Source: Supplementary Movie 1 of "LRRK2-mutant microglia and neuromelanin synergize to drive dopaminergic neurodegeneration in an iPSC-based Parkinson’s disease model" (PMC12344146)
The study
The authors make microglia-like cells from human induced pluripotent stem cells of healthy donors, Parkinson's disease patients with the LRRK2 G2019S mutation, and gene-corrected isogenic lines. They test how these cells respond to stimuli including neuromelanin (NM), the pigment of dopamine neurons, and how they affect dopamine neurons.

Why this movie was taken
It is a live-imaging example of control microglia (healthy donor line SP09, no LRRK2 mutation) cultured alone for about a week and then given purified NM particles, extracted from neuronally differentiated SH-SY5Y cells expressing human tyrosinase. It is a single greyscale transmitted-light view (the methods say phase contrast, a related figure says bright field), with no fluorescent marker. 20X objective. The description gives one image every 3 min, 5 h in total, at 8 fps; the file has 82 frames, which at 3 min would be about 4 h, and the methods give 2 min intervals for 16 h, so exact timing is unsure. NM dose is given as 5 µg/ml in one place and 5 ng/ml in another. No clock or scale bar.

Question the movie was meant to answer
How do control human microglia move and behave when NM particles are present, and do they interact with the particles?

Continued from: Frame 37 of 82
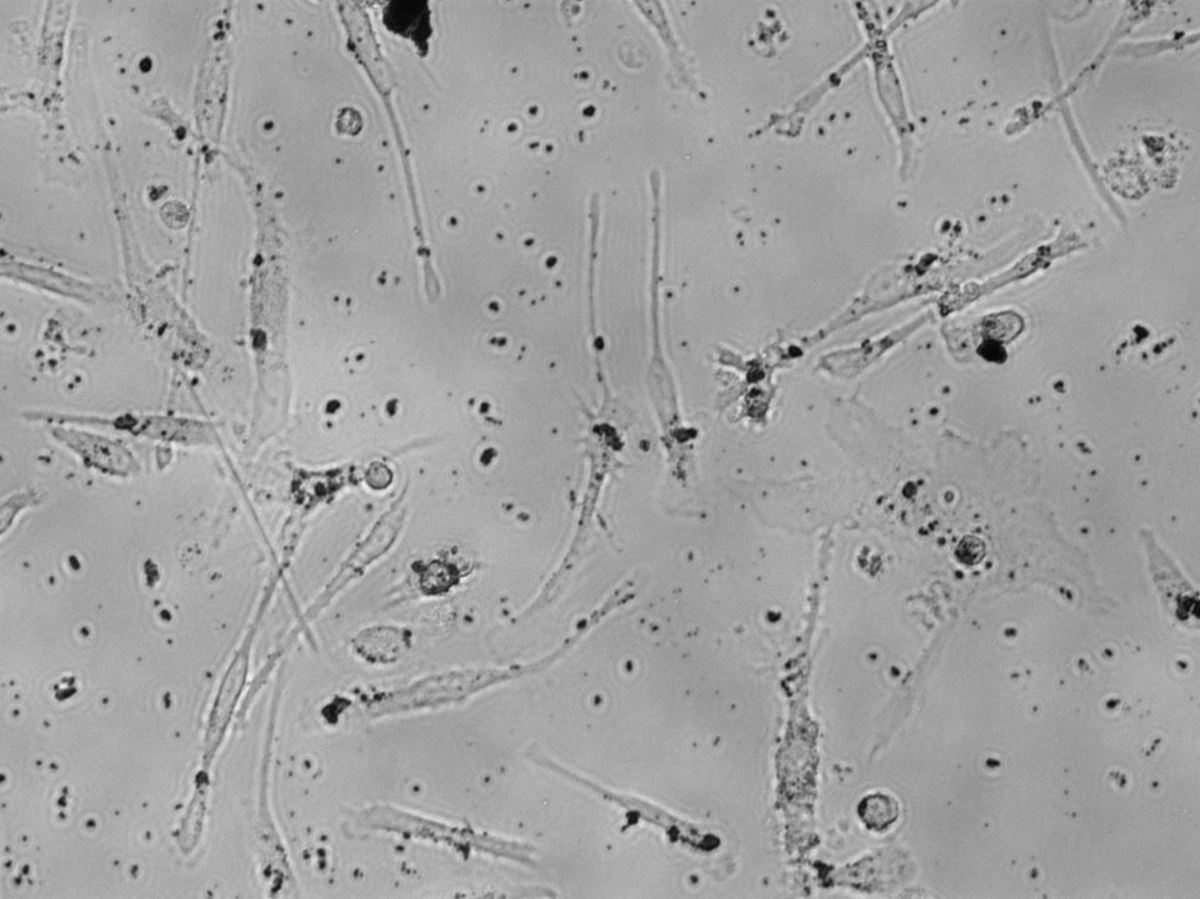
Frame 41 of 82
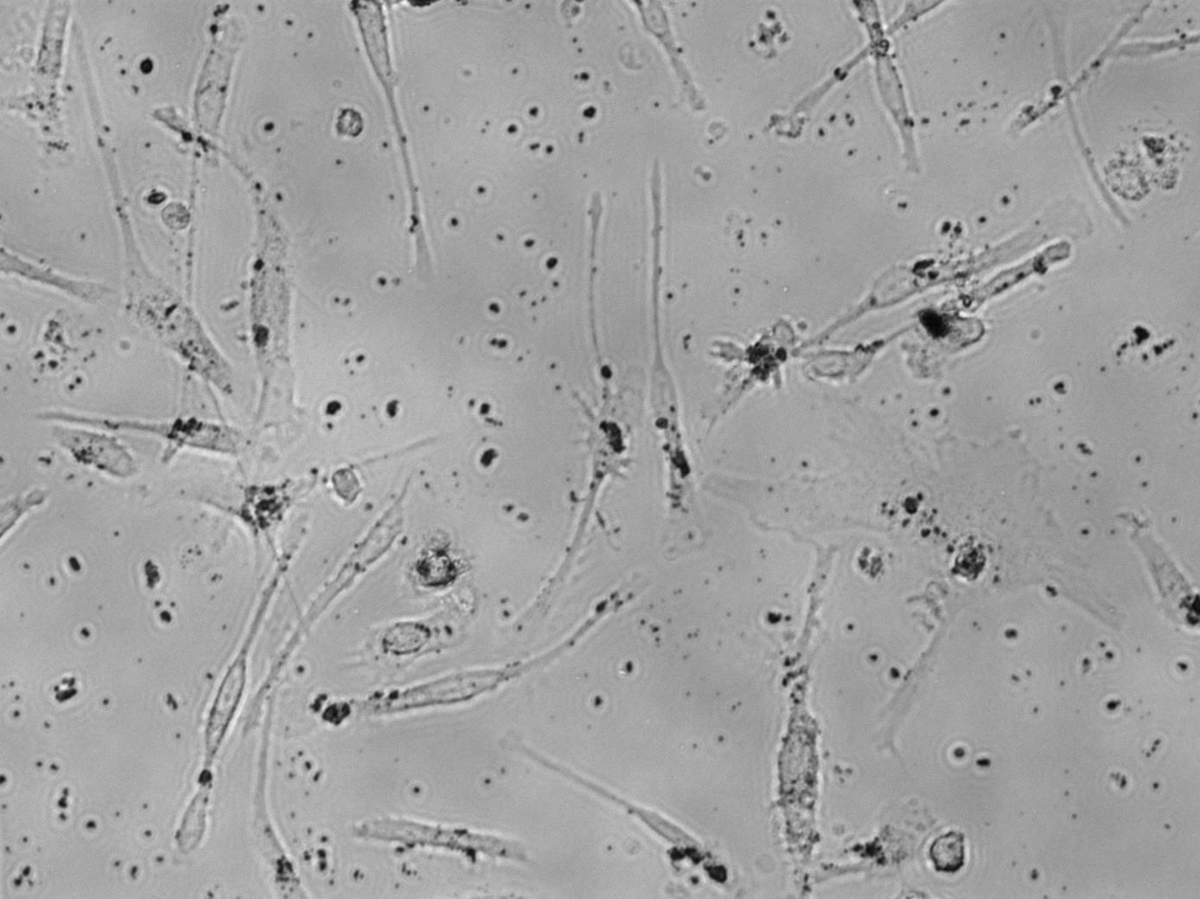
The microglia are condensing their pigment loads while crawling and changing shape. The branched cell draws its two grain masses back into one cluster, which converges with the large grain on its partner's rear process. It then sends a thin process toward the small spindle. In the small oval cell, the rear grains advance faster than the front while the tail lengthens, so cargo again moves relative to the cell, by surface flow or vesicle transport.

Capture may continue alongside this: the small spindle holds a faint, broad front, and a free grain beside it shifts onto its flank in the last interval.

The motile round cell reaches the lower paired spindle by about frame 39, then slows and spreads a thin skirt. Its large particle is now pressed between the two cells, so ownership is ambiguous and engulfment still unproven.

Near the crossed spindles, a pigment-laden cell pulls steadily away and compacts its grains, while a long straight process from its upper neighbour disappears, probably by release and retraction. The respread round cell pulls into a smooth oval at frame 38, flattens again by the next frame, then narrows and spreads on one side, so it cycles between the two forms within single intervals.

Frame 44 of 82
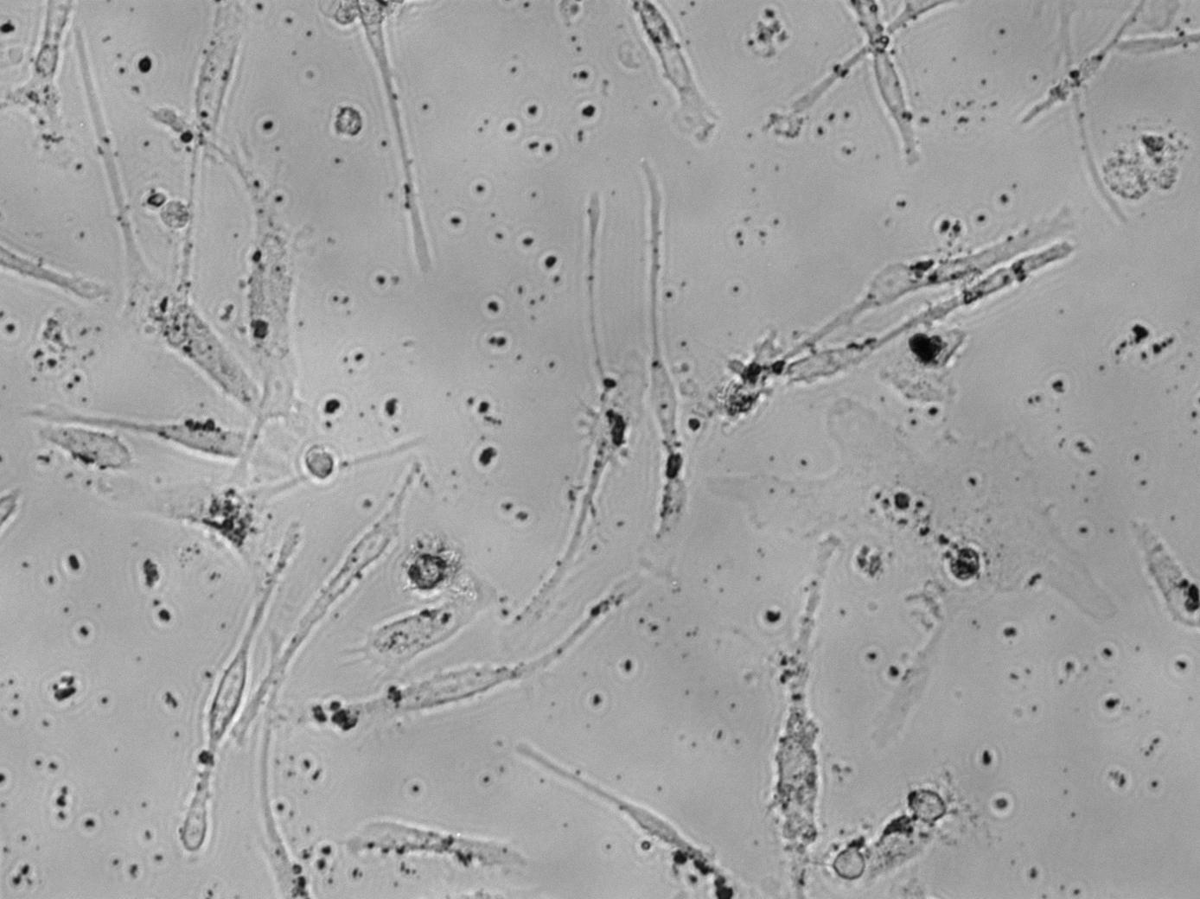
The microglia are now sorting out who holds which particle. The motile round cell draws away from the lower paired spindle, and the large particle goes with it over its thin skirt, so this cell most likely owns it. The load still looks attached rather than clearly engulfed.

I was too quick to credit the small spindle with a new grain: the grain steps off its flank toward the branched cell, whose thin process toward it is withdrawing. That process may be reeling it in, though simple release also fits. The branched cell meanwhile rounds up and then elongates beside the dark grains on its partner's rear process, while the small spindle loses its broad front.

The pigment-laden cell near the crossed spindles changes from radial arms to a broad, thin sheet on one side and carries its pigment cluster along, probably a new leading edge. The star-shaped cell stays compact around its own pigment. Near the bottom right, the pigmented cell ends up touching two round bodies, one arriving by frame 43 and the other closing in afterwards; contact alone does not show phagocytosis.

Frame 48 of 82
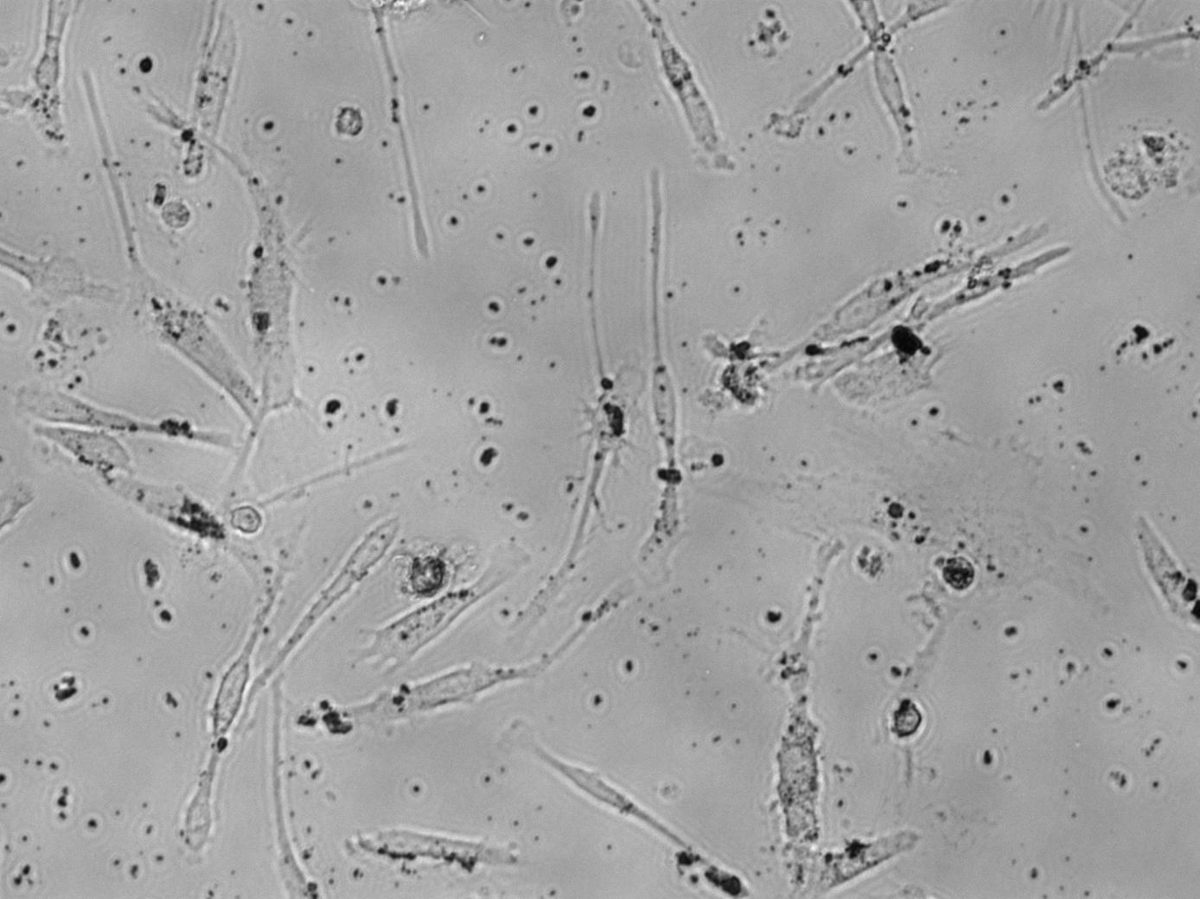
The microglia are now pulling and sorting attached loads. The round, pigment-edged body near the bottom right meets the thin downward process of the very flat cell by about frame 46, then follows its shortening tip, quickly at first and then more slowly. Adhesion followed by process retraction would explain this. A thin trailing strand also fits a living cell crawling under its own power, so it is not clearly prey. The second round body is no longer distinct, but its fate is hidden by overlap.

The branched cell's partner draws its dark grain along the rear process toward its body, separating it from the branched cell's compact cluster. The free grain beside the small spindle now moves away from the branched cell, weakening my suggestion that it was being reeled in.

The pigment-laden cell near the crossed spindles narrows into a spindle, aligning its pigment along its axis. A round cell approaches it mostly after frame 46, trailing a lengthening process. The motile cell spreads while its large particle again touches the lower paired spindle.

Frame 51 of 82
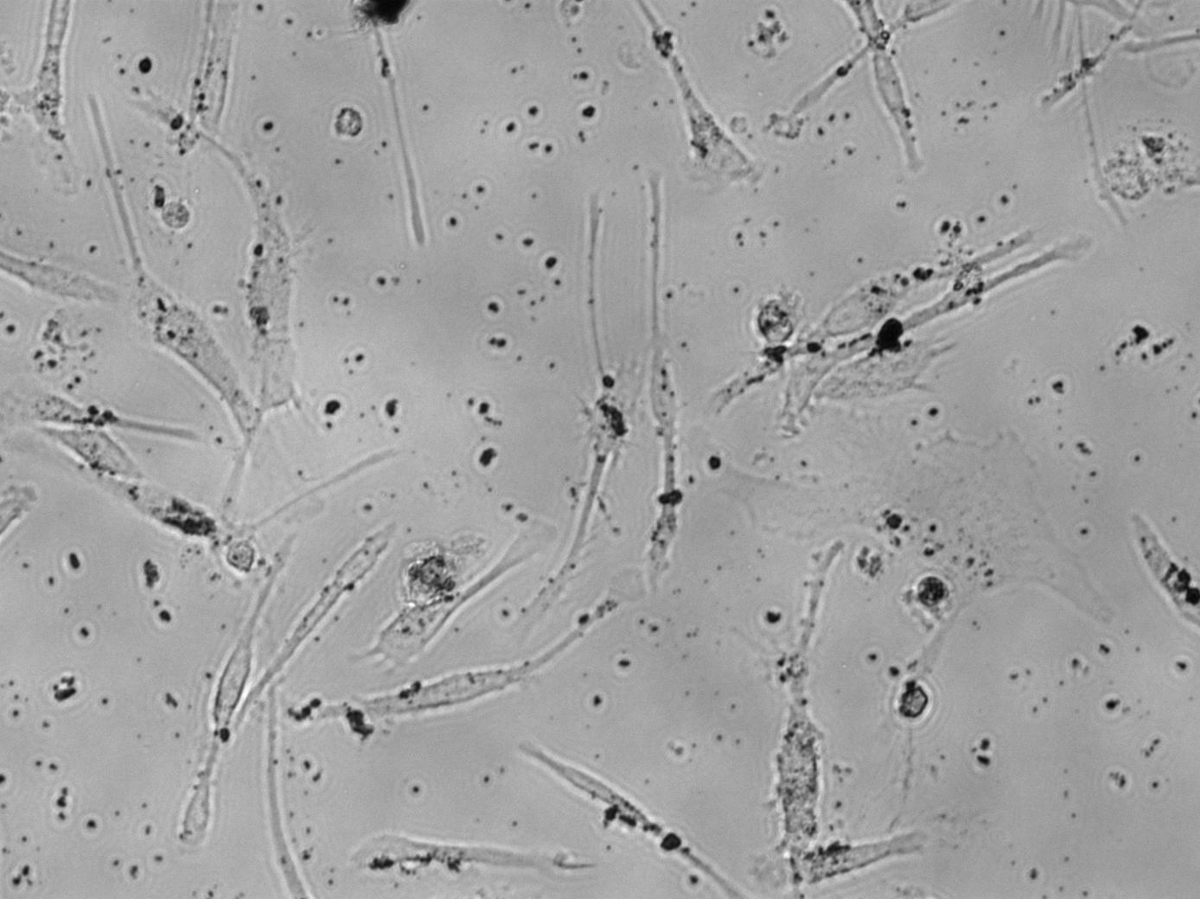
The microglia are drawing distant pigment loads inward while their ends keep reshaping. The small oval cell near the bottom, by now a long spindle, reverses its cargo: its two clumps travel back from the end that had been leading toward the cell body, and that end thins into a tail. The opposite tip barely moves, so cargo is being carried along the cell by retrograde surface flow or by motor transport in vesicles. In a spindle that came in from the top, pigment enters along the rear process, quickly at first and then more slowly, as the leading end opens into a fan. The spindle along the bottom edge pushes out a thin process, mostly after frame 50, and keeps its grains.

Beside the oblique paired spindles, a pigmented cell rounds up by frame 49, sends out spikes, and by frame 51 a round body sits across the neighbouring process. Overlap hides how their grains were divided. The large particle now lies across the lower spindle, so I was too confident in assigning it to the motile cell.

The round body at the very flat cell briefly elongates, then re-rounds, suggesting a living cell rather than passive prey.

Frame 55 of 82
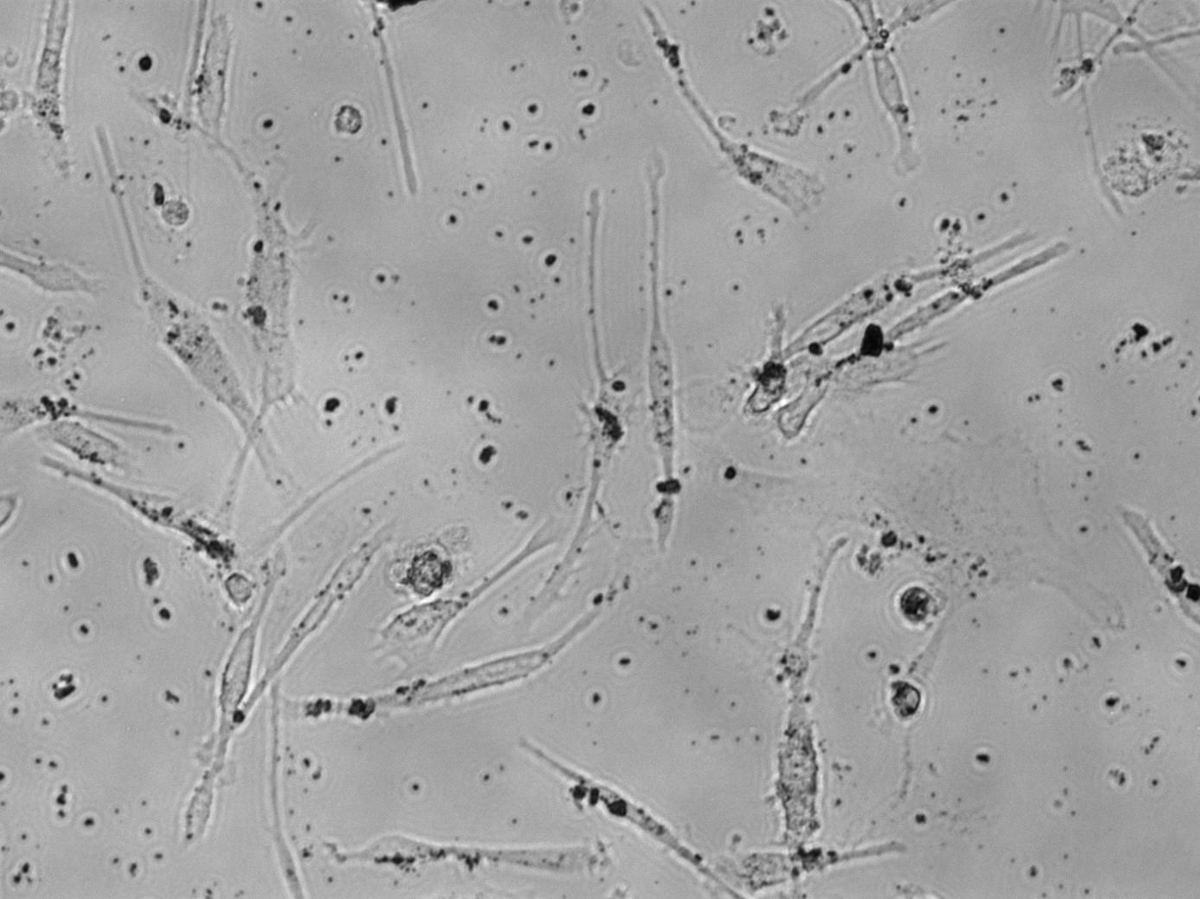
The microglia beside the oblique paired spindles are remodelling around shared pigment. The round body stays compact through frame 52, ruffles sharply in frame 53, then elongates beside the thin, flat cell with a dark cluster on it. This quick shape change supports a living microglia, probably loosening its cortex and re-forming protrusions. The pigmented process it lay across disappears between frames 52 and 53, fitting release and retraction, but overlap hides whether any of its grains were handed over. The flat neighbour's ruffled end becomes a smooth, blunt lobe.

In the small oval cell near the bottom, now a long spindle, both clumps move fast toward the body in the first interval and then stop, so this transport is intermittent. The spindle that came in from the top does the opposite: its fan advances while its main clump lags in a lengthening rear process, so crawling and cargo transport are not tightly coupled.

The spindle along the bottom edge replaces its thin process with a broad end by about frame 52, and a tail forms opposite. At lower right, a pigmented cell crawls past the granular cell's end, carrying its grains.

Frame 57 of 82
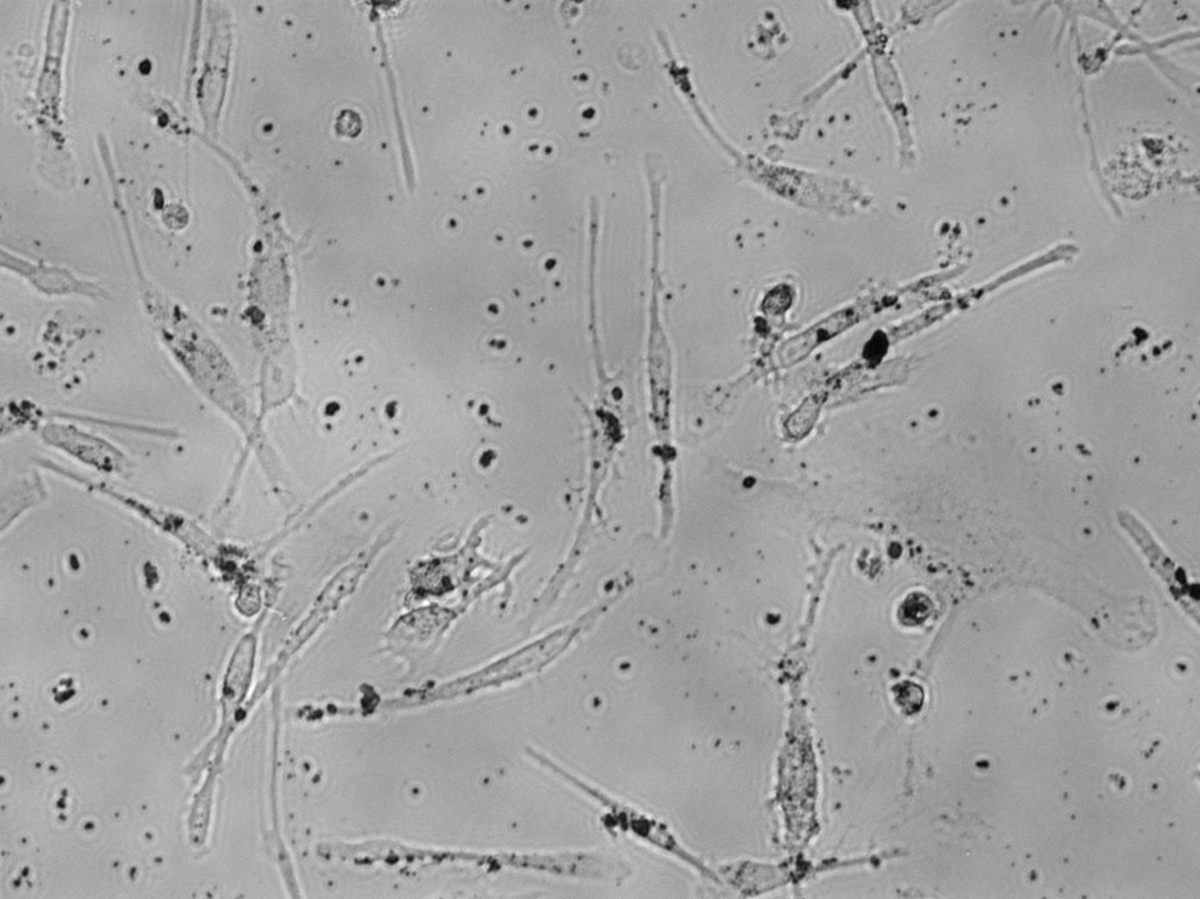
The microglia keep switching between protrusion and contraction without shedding most of their pigment. The cell that had just elongated at the end of the oblique paired spindles pulls away along its upper process by frame 56, still ragged, then becomes compact and refractile by frame 57. Its re-spreading was therefore brief. Dark material stays within its outline, but one cluster now sits at its edge, so internalisation remains unproven; a thin, granular process also appears beside it, its owner hidden by overlap.

The respread cell near the centre retracts its long process mainly in the last interval, while the star-shaped cell above it sends out irregular branches, fitting adhesion release beside renewed actin-driven protrusion. The very flat cell pushes out a rounded, ruffled lobe.

In the small oval cell near the bottom, the grains turn round and advance again toward the former front while the tail tip barely moves. In the flattened, clump-bearing cell, the thick cell body slides away along its axis while the two clumps move little and stay at the rear: body movement and cargo transport are separable.

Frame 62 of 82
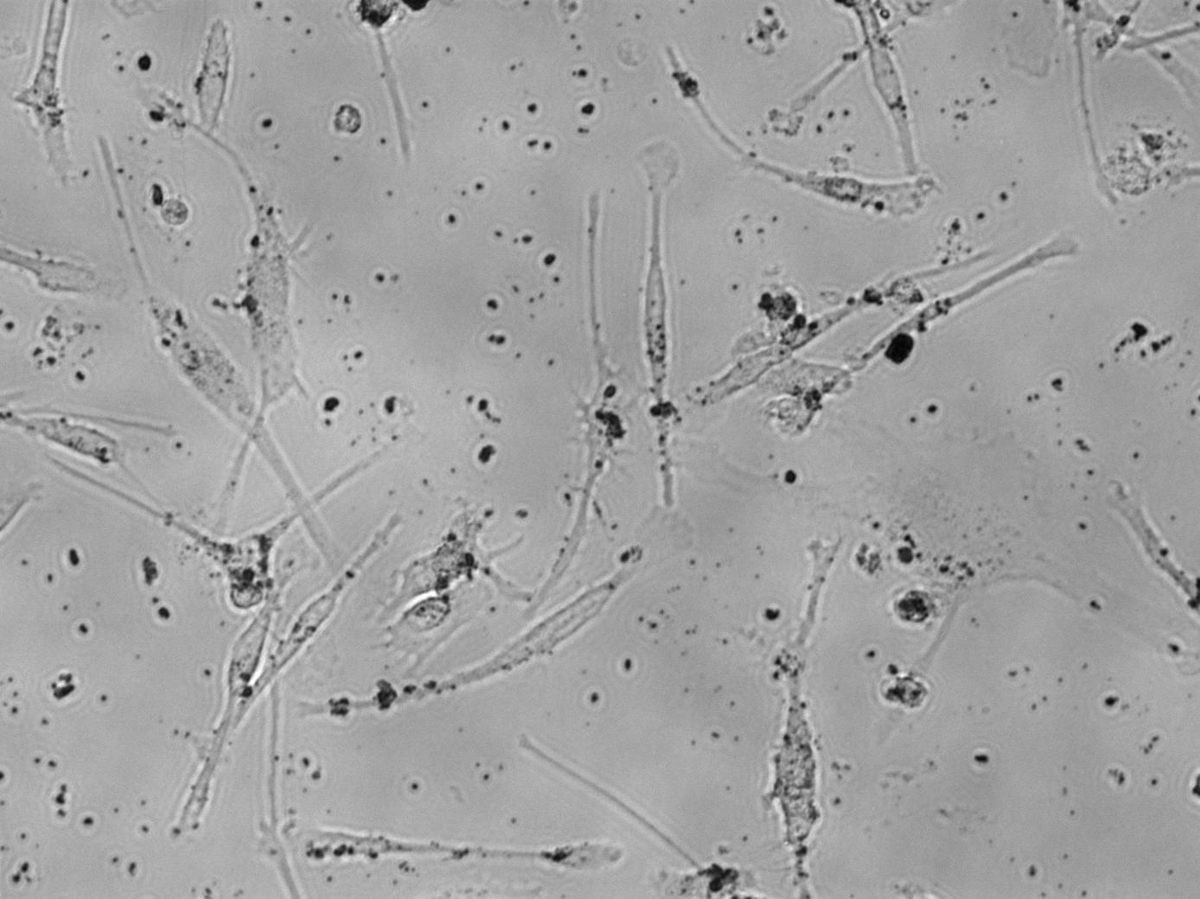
The microglia are moving bound pigment at different paces. A grain on the edge of the very flat cell creeps evenly along that margin while nearby free grains stay put, so far getting hardly closer to the granular centre. Retrograde actin flow can drag surface-bound particles in this way, as shown for virus particles on cell protrusions (PMC2518865), but slow shifting of the margin would fit as well. The same cell's ruffled lobe flattens into a thin sheet by about frame 60.

The small oval cell near the bottom crawls away with its grains massed in the body, stretching its tail from a nearly fixed tip. The straight central spindle opens a broad fan at one end from frame 58, while its opposite tip shortens and its pigment moves toward the fan, reversing its earlier direction. In the spindle along the bottom edge, one clump advances behind an enlarging front while the other stays at the far end, so the two separate.

Beside the oblique pair, the compact pigmented cell loses its smooth outline and spreads a thin skirt, while the blunt lobe below ruffles open by frame 58. The large particle stays beside the lower spindle, still apparently external.

